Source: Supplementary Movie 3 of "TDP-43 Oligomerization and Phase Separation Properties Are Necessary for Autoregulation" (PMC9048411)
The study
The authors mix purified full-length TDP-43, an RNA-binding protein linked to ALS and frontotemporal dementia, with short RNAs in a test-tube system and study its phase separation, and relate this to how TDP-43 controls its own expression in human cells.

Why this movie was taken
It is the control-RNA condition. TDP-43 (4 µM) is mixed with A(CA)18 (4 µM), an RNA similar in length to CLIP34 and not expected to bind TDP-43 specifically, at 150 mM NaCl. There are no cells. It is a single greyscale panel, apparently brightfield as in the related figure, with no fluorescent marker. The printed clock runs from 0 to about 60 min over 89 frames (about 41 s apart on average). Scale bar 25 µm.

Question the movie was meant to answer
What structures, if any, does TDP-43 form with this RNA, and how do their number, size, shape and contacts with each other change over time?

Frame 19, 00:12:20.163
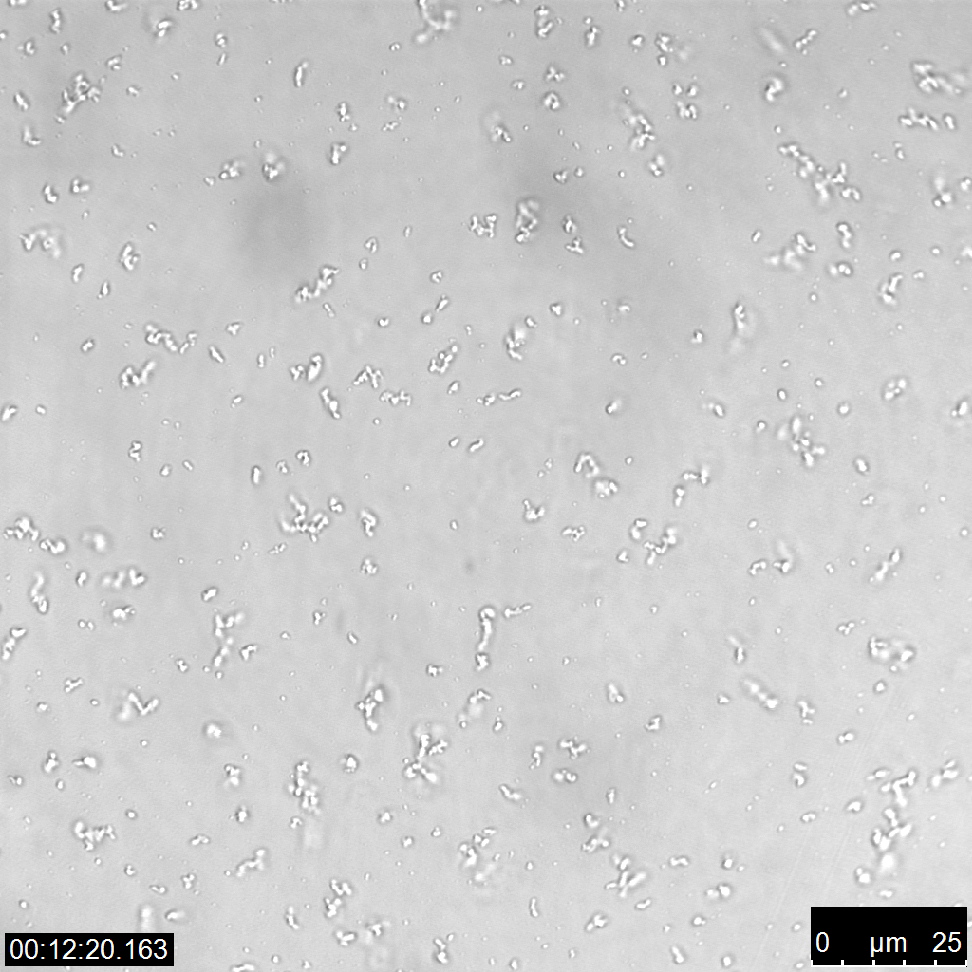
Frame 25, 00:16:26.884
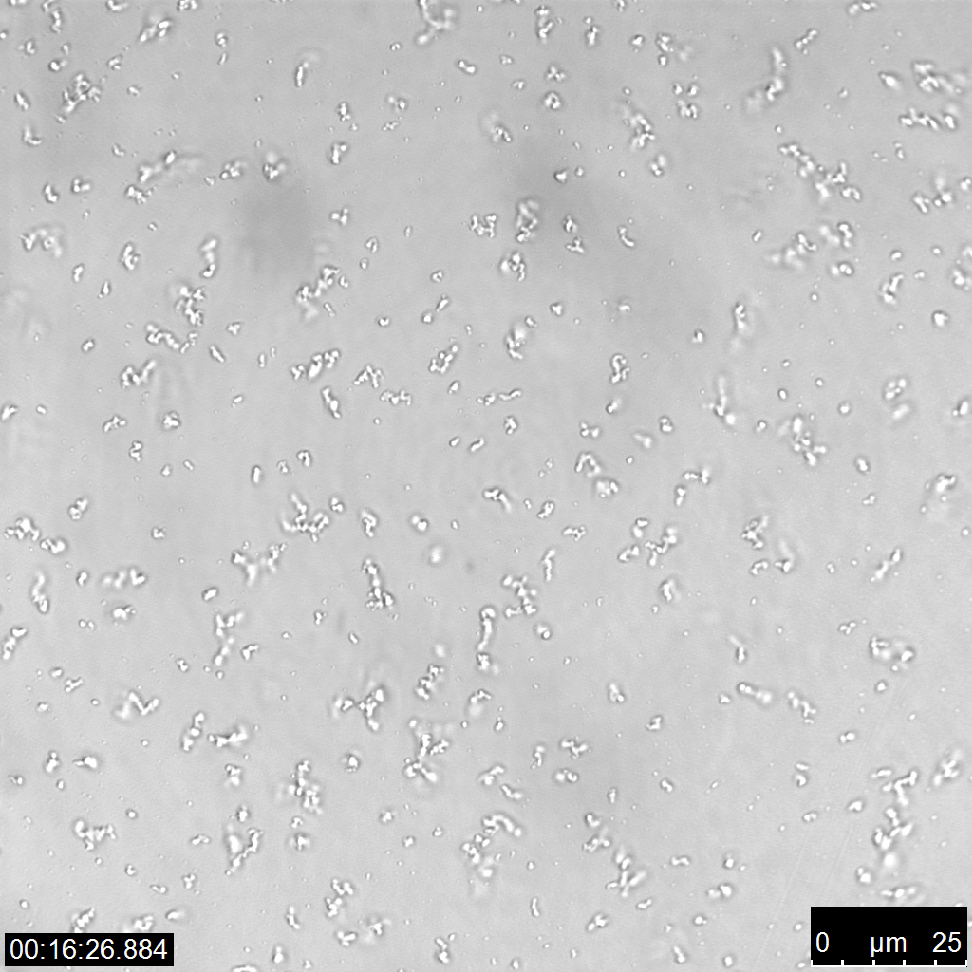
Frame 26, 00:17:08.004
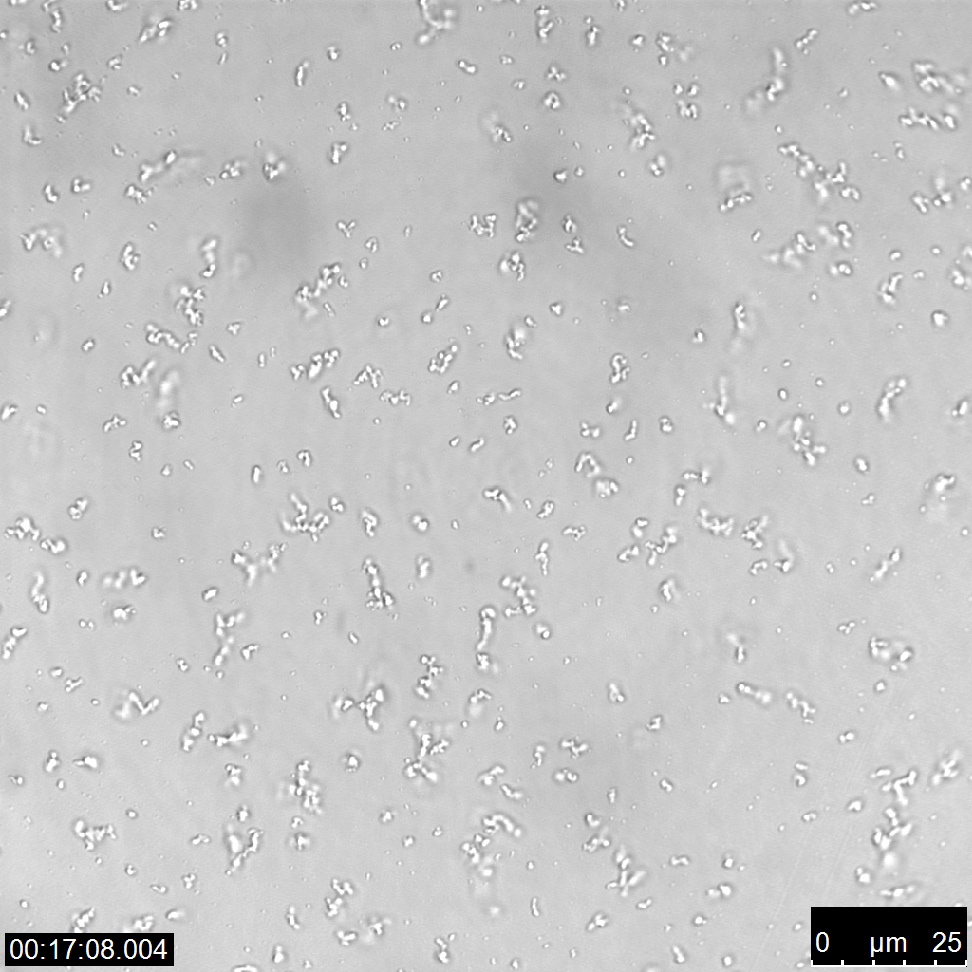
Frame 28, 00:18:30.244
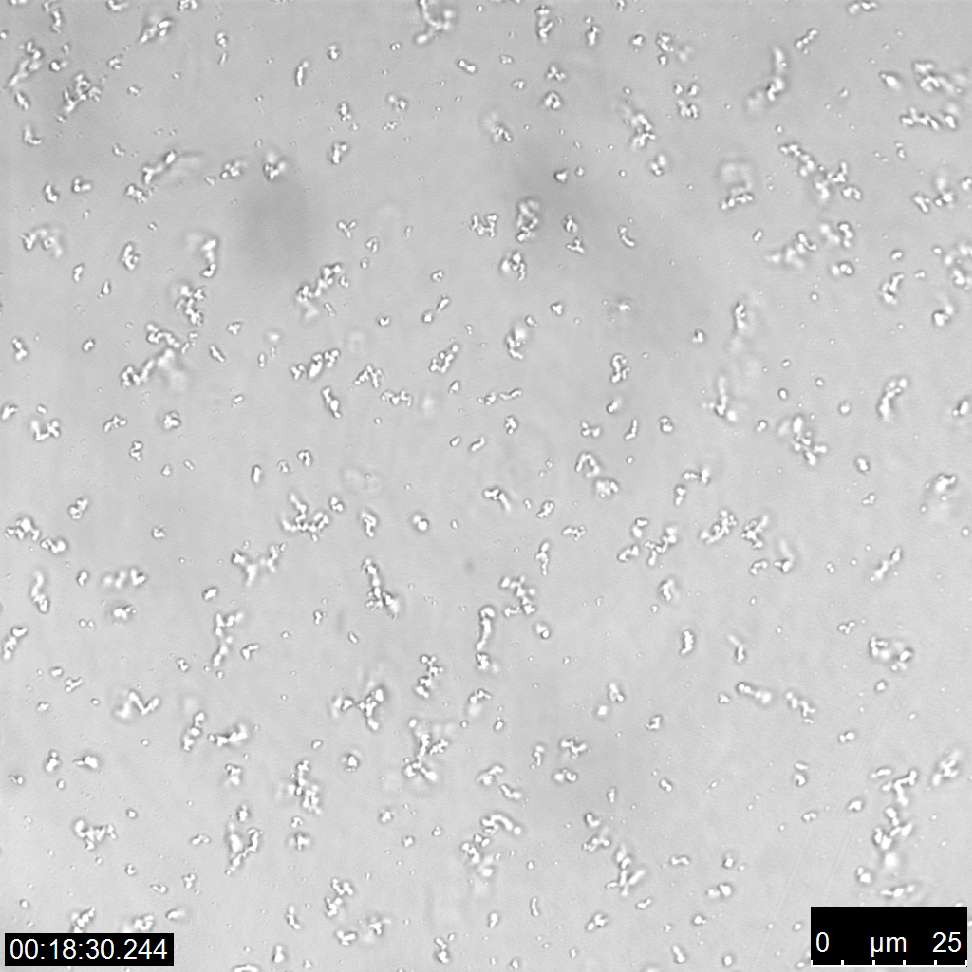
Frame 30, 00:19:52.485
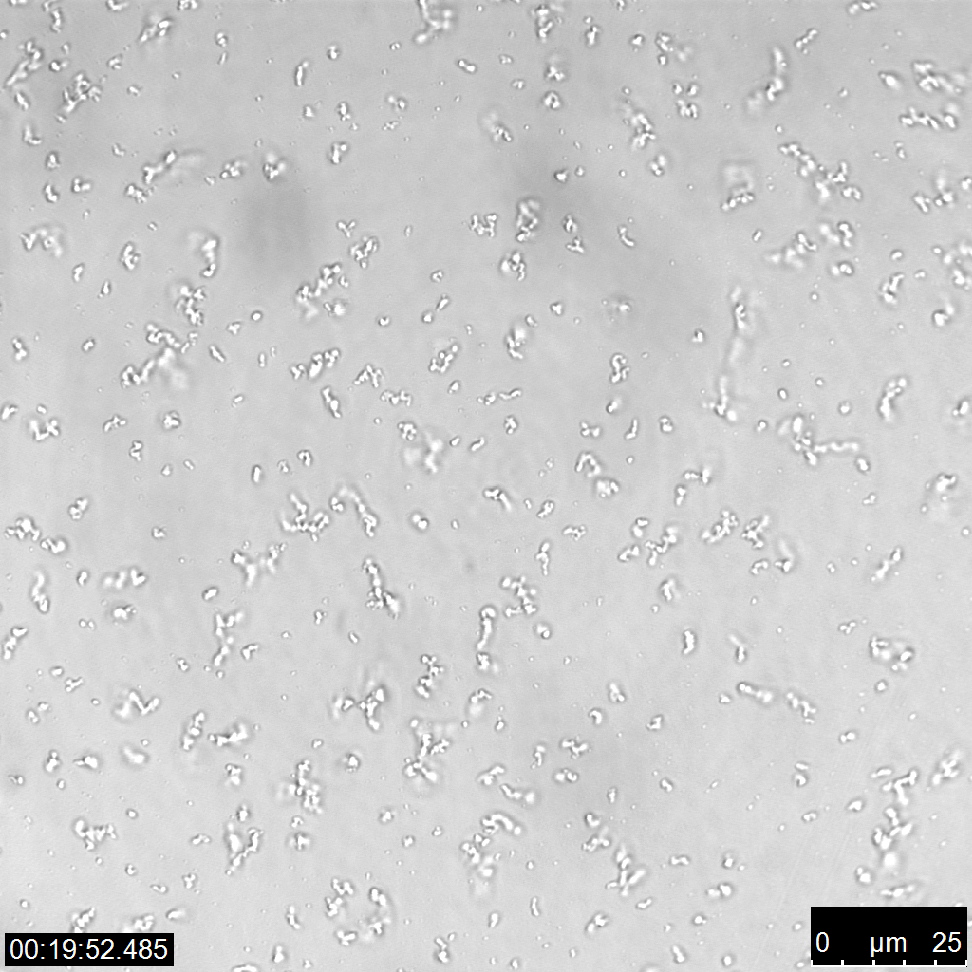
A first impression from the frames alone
Raised TDP-43 chains act as stiff cantilevers that neither sag nor fold for up to about 48 minutes. The frames show a chain that arrives blurred at 12:20 and by 13:42 has one sharp and one soft end. It keeps much the same outline and angle to the end. The branched piece added by 35:38 also keeps its pose for about 25 min. Established knowledge: capillary forces should shorten a fluid micrometre-wide filament, and weak joints should let a free arm wobble or fall flat. Inference: the bead-to-bead joints carry bending load, which is stronger evidence for solid-like bonds than arrested fusion on glass. The arm is held at one end only, so glass pinning explains its shape less well. Blur means the height of the arm is not measured.

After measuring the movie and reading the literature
A still TDP-43 chain with a rocking tip
In a test-tube movie, one half-raised chain of TDP-43 protein beads held its pose to within a few hundredths of a micrometre for about 47 minutes, while the end piece of a branch stuck to it rocked in nearly every frame for 25 minutes, so at least one joint there seems to act as a hinge.

TDP-43 mixed with a control RNA makes small beads that stick into chains without rounding up. The first reader proposed that raised chains are stiff cantilevers because they neither sag nor fold. The deciding test, a z-stack showing the raised end is free, cannot be run on this file.

For the one chain named, the stillness is real. It docks between frames 19 and 20 with one end in focus and the other blurred, the reverse of its appearance in frame 19, so blur reports height. From then on the blurred end jitters 15-33 nm relative to the sharp end and shifts by at most about 43 nm per axis in each of two periods. Its angle varies by 0.5 degrees before the branch arrives.

The one branch named is different. Its shaft is nearly still, but its end piece rocks in nearly every frame from 52 to 89. The tip jitters by 157 and 465 nm in y and x, the lower arm by 31 and 62 nm; tip orientation follows position (r 0.87) at a near-constant radius. Successive positions are uncorrelated and the amplitude does not decline, as expected of a thermal hinge. So the claim that the branched piece keeps its pose is wrong for its tip.

This helps part of the interpretation. A floppy joint is visible at this frame rate, so the chain's stillness means something. The gravity argument is weak: by my estimate, a bead's weight exerts only about 2 kT of torque. Against Brownian motion the chain would be at least about a thousand times stiffer in bending than the hinge (inference). A hidden support under the blurred end remains the main rival, and slight settling is not excluded.

How common is this? In a split-half census, 5 of 282 objects, at three places, move more than 0.6 px. Most of the others are probably held by the glass, so this does not show that most joints are rigid. Among the blurriest fifth, 9 of 57 exceed 0.4 px, so 'all raised clusters are still' is not established. The no-RNA movie has 15 of 279 objects over 0.6 px, including one clear rocking piece. CLIP34 has 0 of 365, but it makes droplets, so there are few chains to test.

The source paper reports gel- or solid-like chains with little FRAP recovery and shows them as stills, without joint mechanics. Bond-angle fluctuation is an established measure in synthetic colloids. What is left is a modest new example: one still chain and one well-measured hinge on it.

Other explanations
(1) The soft end is propped on glass or an unseen piece (about 25%). FOR: no z-stack; small particles lie on the glass. AGAINST: the end stays blurred and nothing sharp shows beneath it. 
(2) Fast wobble of the chain averaged within each exposure (about 5%). FOR: exposure is unknown. AGAINST: the tip shows large frame-to-frame jumps; my row-jitter test was not decisive. 
(3) The rocking tip is not attached, or is held by a loose thread and not a joint (about 10%). FOR: a dark gap separates it from the arm in many frames. AGAINST: it arrived with the arm, stays 1.43±0.15 µm from the arm end, orientation follows position (r 0.87), and a link shows in frame 60. 
(4) Drift, focus or scan jitter explains the rocking: excluded, since arm and glass neighbours move far less in the same frames. 
(5) A very viscous liquid could also hold a shape for 47 min; not excluded, though little FRAP recovery favours gel or solid.

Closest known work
Nearest opened: PMC6318620 (passages read), bond-angle fluctuations between touching 1 µm polymer-coated colloids as a proxy for contact friction, variances 6.7 and 19.2 deg2. Same measurement idea and particle scale; differs in being synthetic. Here the chain is at most about 0.25 deg2 and the hinge about 290-480 deg2. Left as new: one TDP-43 example of a still chain with a rocking piece on it. 
PMC9048411 (opened): same sample; non-fusing gel/solid chains, no joint mechanics. 
PMC8811844 (passages read): FUS LC condensates with arrested coalescence that remain liquid-like; a caution that arrested fusion alone does not prove solidity. 
PMC11823635 (abstract only): noncentral frictional forces in colloidal gels. 
French et al. 2019 and Grese et al. 2021, cited by the source, were not found in the searches and not read.

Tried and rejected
Peak tracking of single beads jumped between maxima and was discarded. Chain angle by centroid after frame 52 is contaminated by the branch and by a piece present in frame 89. Apparent growth of projected length by centroid was not supported by template tracking, so sag is not claimed. Row-to-row jitter within a frame was inconclusive. The sliding-window map mixes in arrivals and gives no hinge count. An earlier census was replaced by the split-half one; a first run of it returned nothing. I dropped the claim that most TDP-43 joints are rigid, because objects in focus are probably held by the glass. The no-RNA counts may be raised by blurred background and larger drift in that movie, so the two conditions are not compared.

